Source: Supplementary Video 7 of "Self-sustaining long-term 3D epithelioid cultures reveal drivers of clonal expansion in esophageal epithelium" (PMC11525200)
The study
The authors grow 'epithelioids', stratified sheets of primary mouse esophageal keratinocytes on permeable membrane inserts, keep them for months without passaging, and study how cells and their descendants share the available space.

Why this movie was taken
It is one of several examples from a lineage-tracing experiment. Epithelioids from Rosa26 confetti/confetti mice were given Cre by adenovirus in vitro, so that recombined cells switch on one of several fluorescent colours, inherited by their descendants. Green and red/orange signals are seen in the frames; the paper does not say which confetti protein each shows. A patch of a single colour is called a single-colour area (SCA) and may come from one cell or from neighbouring cells of the same colour. Dark regions are not necessarily empty, as they may hold cells without visible label. One panel: the same region imaged repeatedly, about weekly, in an Incucyte system (x4 objective). Printed labels run from 4 to 20 weeks over 15 frames. Scale bar 1 mm.

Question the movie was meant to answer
How do the size, shape and number of single-colour areas in this region behave over months in culture?

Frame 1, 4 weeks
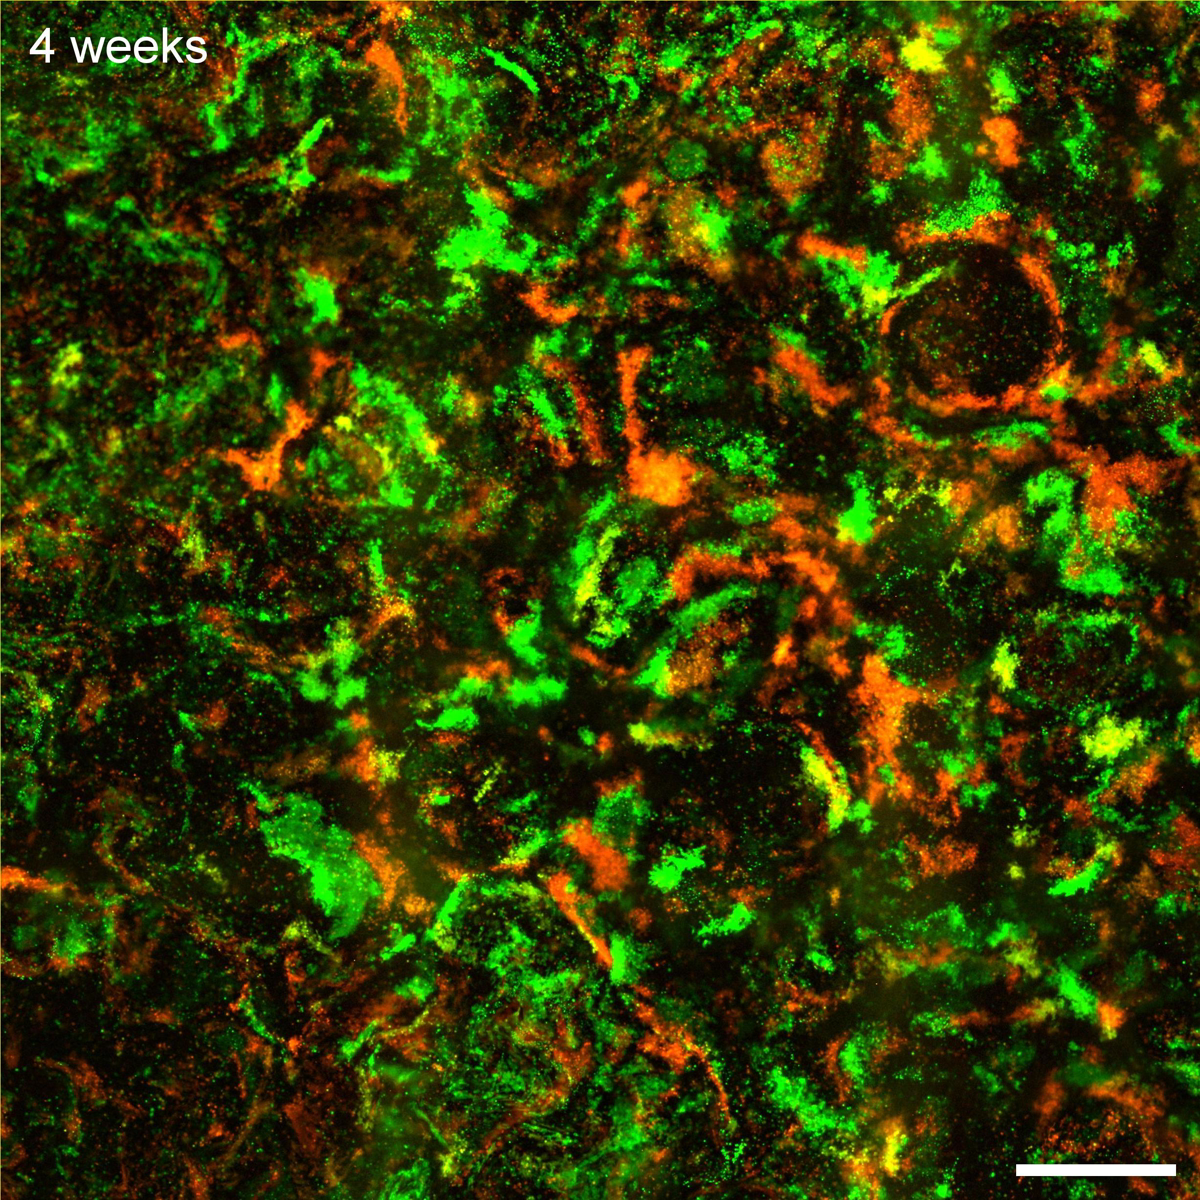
The culture is a self-renewing sheet of esophageal keratinocytes. In this type of epithelium, basal progenitors divide on the membrane while differentiating daughters move upward and are shed, so each lost basal cell leaves space for a neighbour's division. Cre made a heritable confetti choice in some cells, so a patch reports where labelled cells and their descendants persist. Following the region for months tests whether lineages hold their ground, expand or vanish, and whether a few come to occupy most of the space.

At 4 weeks the sheet is a fine mosaic. Many lineages coexist, most as ragged patches a few tenths of a millimetre across, with both labels interspersed and the largest patches approaching a millimetre. Patches this size must contain many cells, but adjacent same-label founders could have merged. Some patches carry both signals, either because both confetti alleles recombined or because differently labelled cells overlap in the layers. Fine speckle between patches is probably scattered single cells or differentiated cells and shed material.

Many patches are stretched into streaks and arcs, one nearly encircling a weakly labelled disc about 1 mm wide. This suggests that cells have moved or been pushed together, perhaps around an expanding unlabelled population, though a single frame cannot show that.

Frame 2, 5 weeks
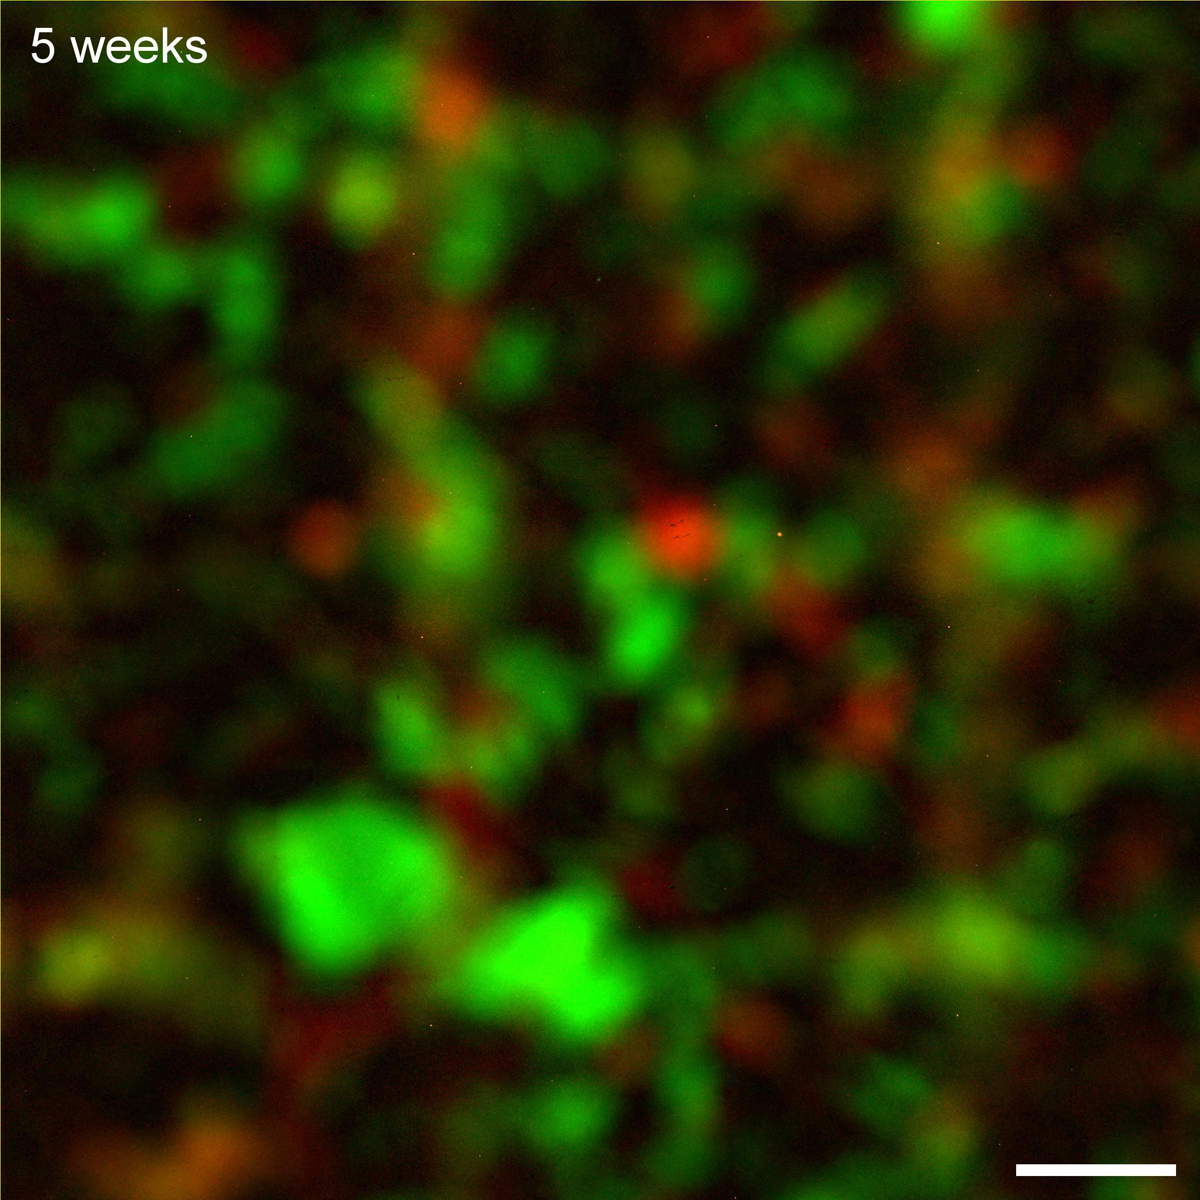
The epithelium probably kept turning over this week, but how its lineages changed cannot be judged, because this frame is far out of focus. Defocus spreads each patch's light and erases fine speckle, so the smoother, rounder and apparently fewer patches are not evidence that clones merged or were lost.

Only the coarsest features can be compared. The large green-labelled patch that neared a millimetre at 4 weeks still lies at about the same place, so its cells have probably held their ground. That would need continued division by labelled basal progenitors, since differentiated cells alone should be shed over such a period. Its wider outline could be blur. A second strong green-labelled patch now lies beside it, where there had been thin arcs and scattered signal. Local expansion or cells pushed together could produce this, as could summed blurred light from several small patches.

The red/orange arc around the weakly labelled disc is no longer resolved, so whether that disc is expanding remains untested.

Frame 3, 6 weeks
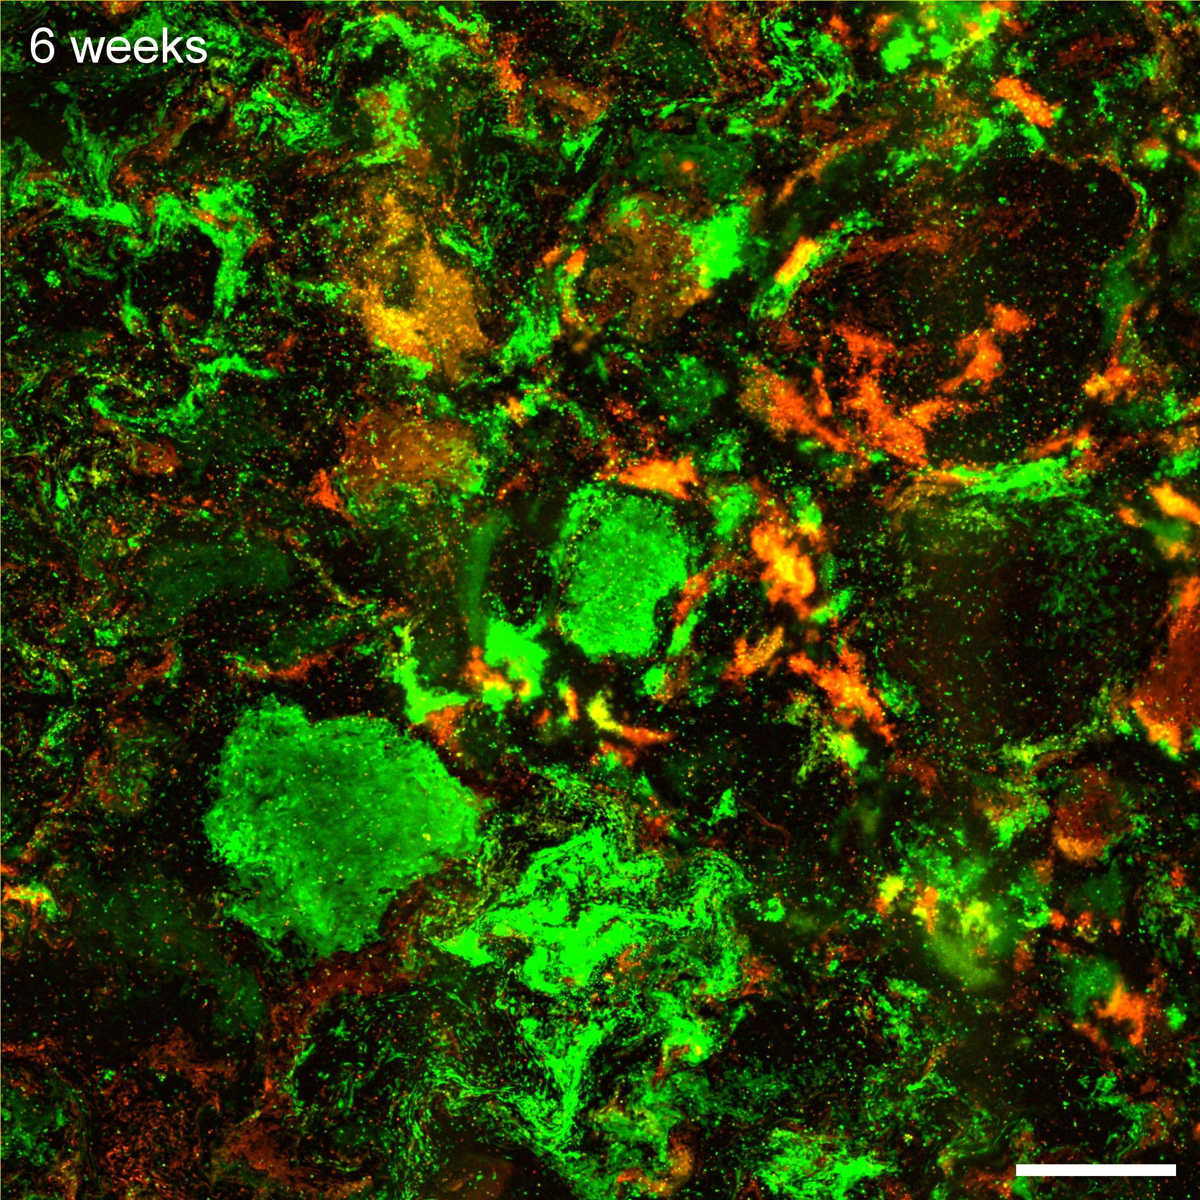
Some keratinocyte lineages are now gaining ground as coherent sheets. Back in focus, the persistent large green-labelled patch is about 1.7 mm across, up from just under 1 mm at 4 weeks, so its wider outline at 5 weeks was probably not blur alone. Its even interior suggests that labelled basal progenitors are replacing their own losses and taking neighbours' space, although merging with adjacent same-label cells could contribute. A second compact patch, about 1 mm long, now stands out near the centre. A blurred green-labelled signal about as long already lay there at 5 weeks, so this lineage probably did not arise within the week, though blur hides whether it was then one patch or several.

The strong patch beside the large one is different: it resolves into swirling strands interleaved with unlabelled or weakly labelled cells, so it was not one solid expansion. Other labelled lineages form thin arcs around a weakly labelled domain about 2 mm wide, as if squeezed by its growth. Unlabelled cells may therefore be expanding too, but active migration could also draw patches into arcs.

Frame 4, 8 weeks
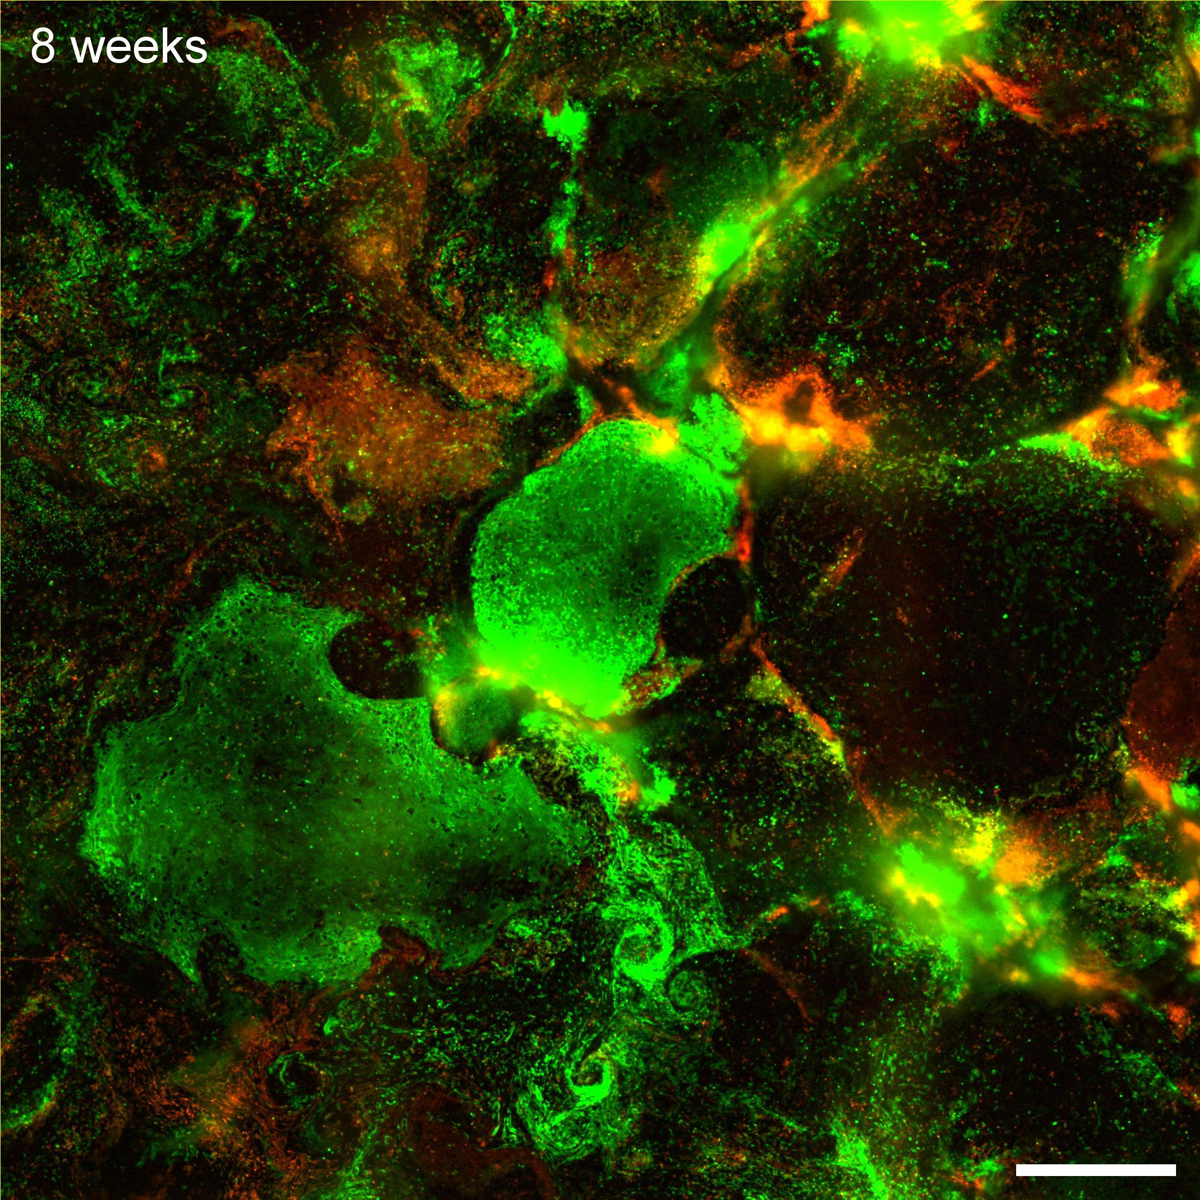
Labelled and apparently unlabelled lineages are now competing as expanding domains. Over two weeks the large green-labelled patch has widened from 1.7 to about 3.2 mm and taken ground the swirling strands held. The central one has roughly doubled in width to about 1.7 mm. Both keep continuous interiors, which favours sustained progenitor division with coherent spreading, though same-label merging remains possible.

Their gains are not unopposed. Sharply rounded dark domains about 0.6 mm across indent both patches, and larger ones border the squeezed red/orange lineages, whose ragged patches right of centre have been replaced by thin seams. That strengthens the idea that unlabelled cells are also expanding, although the small dark discs could be gaps. Bright, blurred signal where seams meet suggests cells piling into thicker ridges out of focus.

The strands now curl into spirals, so cells there have probably moved collectively, showing that division alone does not shape the patches. Fewer, larger domains are replacing the mosaic, least clearly at the upper left.

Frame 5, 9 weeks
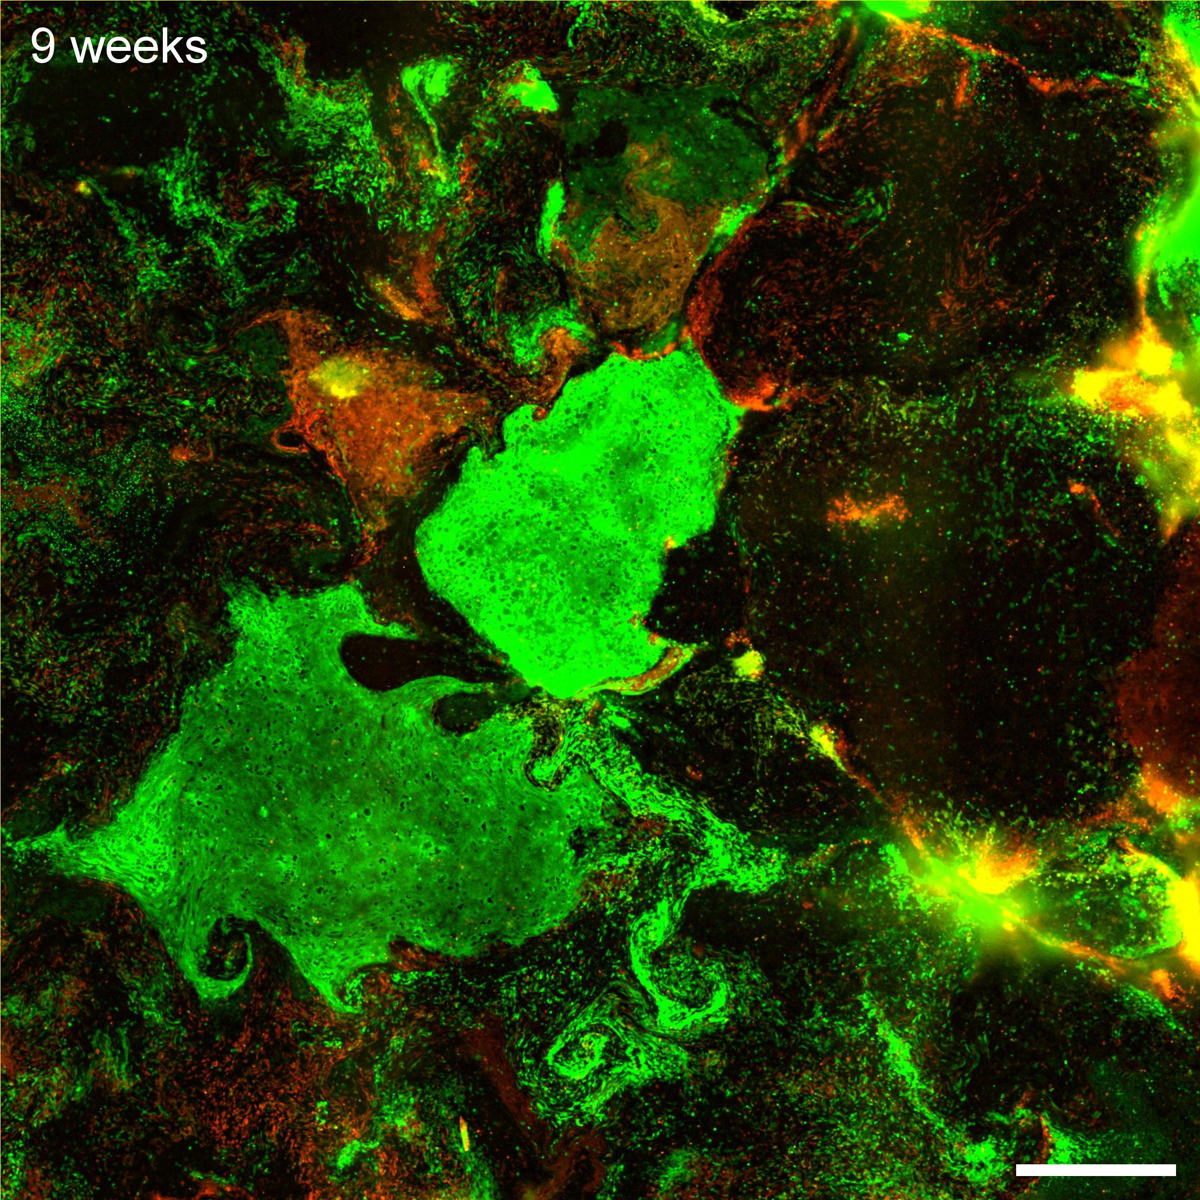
Collective cell movement now reshapes the lineages as much as growth does. The central green-labelled patch gained ground, from about 1.7 by 1.9 mm to 2.0 by 2.2 mm, mostly toward its upper and left sides, and stayed a continuous sheet, so its progenitors are probably still out-replacing neighbours. The large patch gained little net area: its left flank drew in to a tapering tail, and its lower edge curled into a hook around mixed cells. Those curls resemble the nearby strand spirals, which suggests that cells flow together.

The small dark discs lost their roundness, one stretching into a teardrop almost enclosed by the large patch and the other becoming an angular notch. They therefore yield to their surroundings, but this does not separate unlabelled cells from gaps.

Several bright seams around the central patch are now thin and sharp. Piled-up cells may have been shed or flattened, though a better focal plane could contribute.

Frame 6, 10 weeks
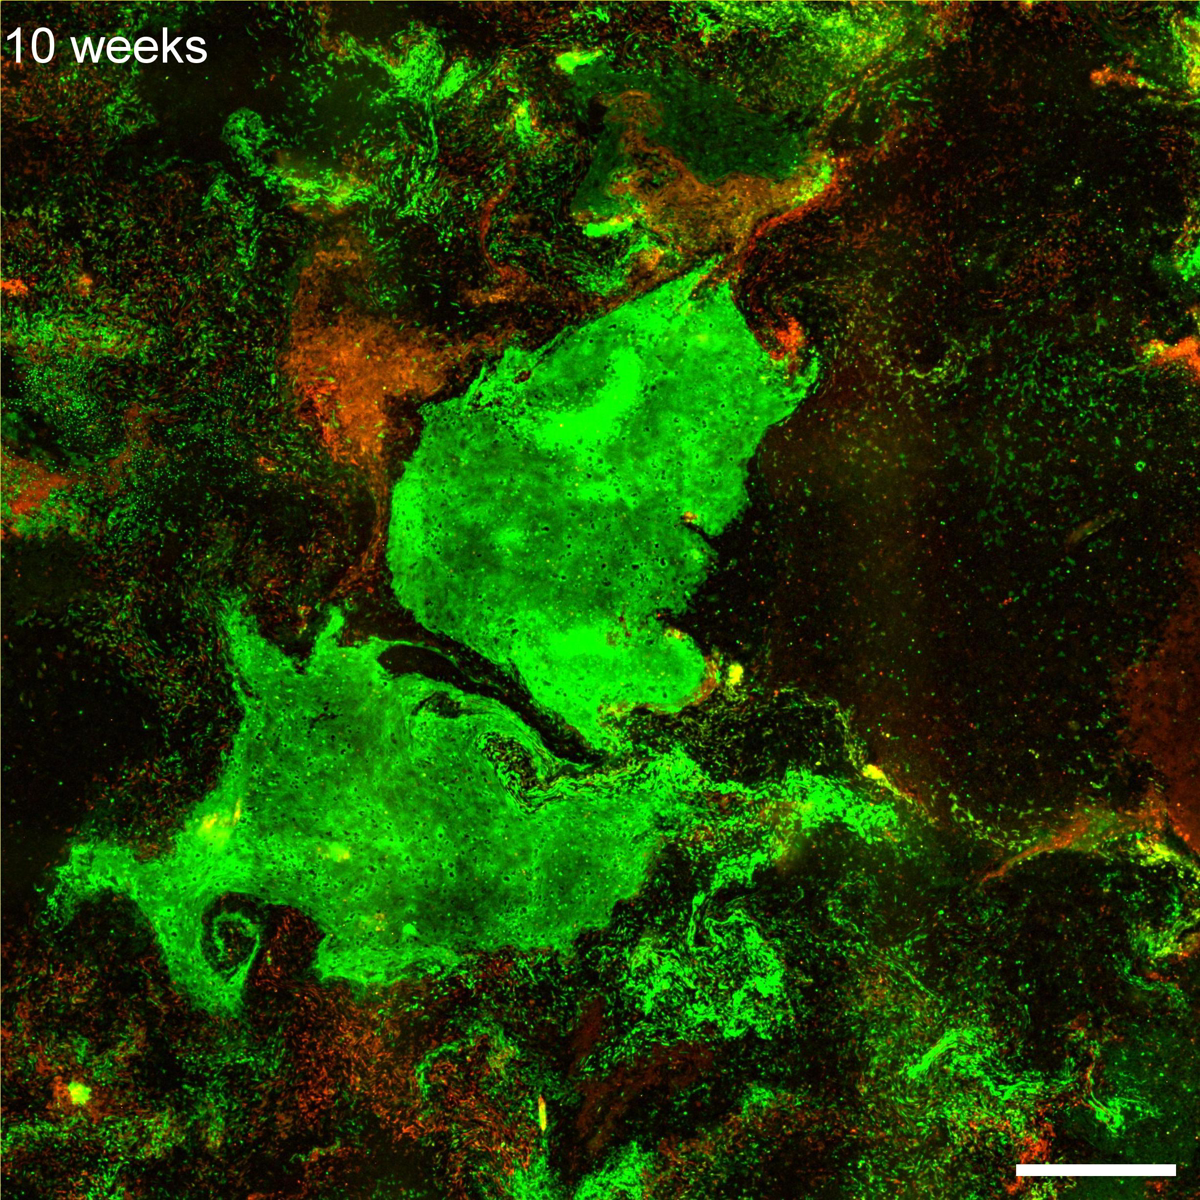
The central green-labelled lineage had its strongest week yet, growing from about 2.0 by 2.2 mm to 2.7 by 3.1 mm. Its sheet stayed continuous as it spread, so progenitor division probably drives the gain, with flow or flattening contributing. It took space from several neighbours: it filled much of the dark notch on its flank, drove a pointed front into the base of the two-toned patch above, and now leaves the red/orange patch beside it drawn out along their border.

The large patch mainly shifted. Its left flank and tail withdrew while its opposite edge advanced, again suggesting collective movement. A thin dark strip now separates the two green-labelled patches, the teardrop having been squeezed into it.

The bright, blurred ridges on the far side of the dark domain have largely gone, leaving thin streaks. Since nearby cells were sharp in both weeks, the piles were probably shed or dislodged, rather than merely brought into focus.

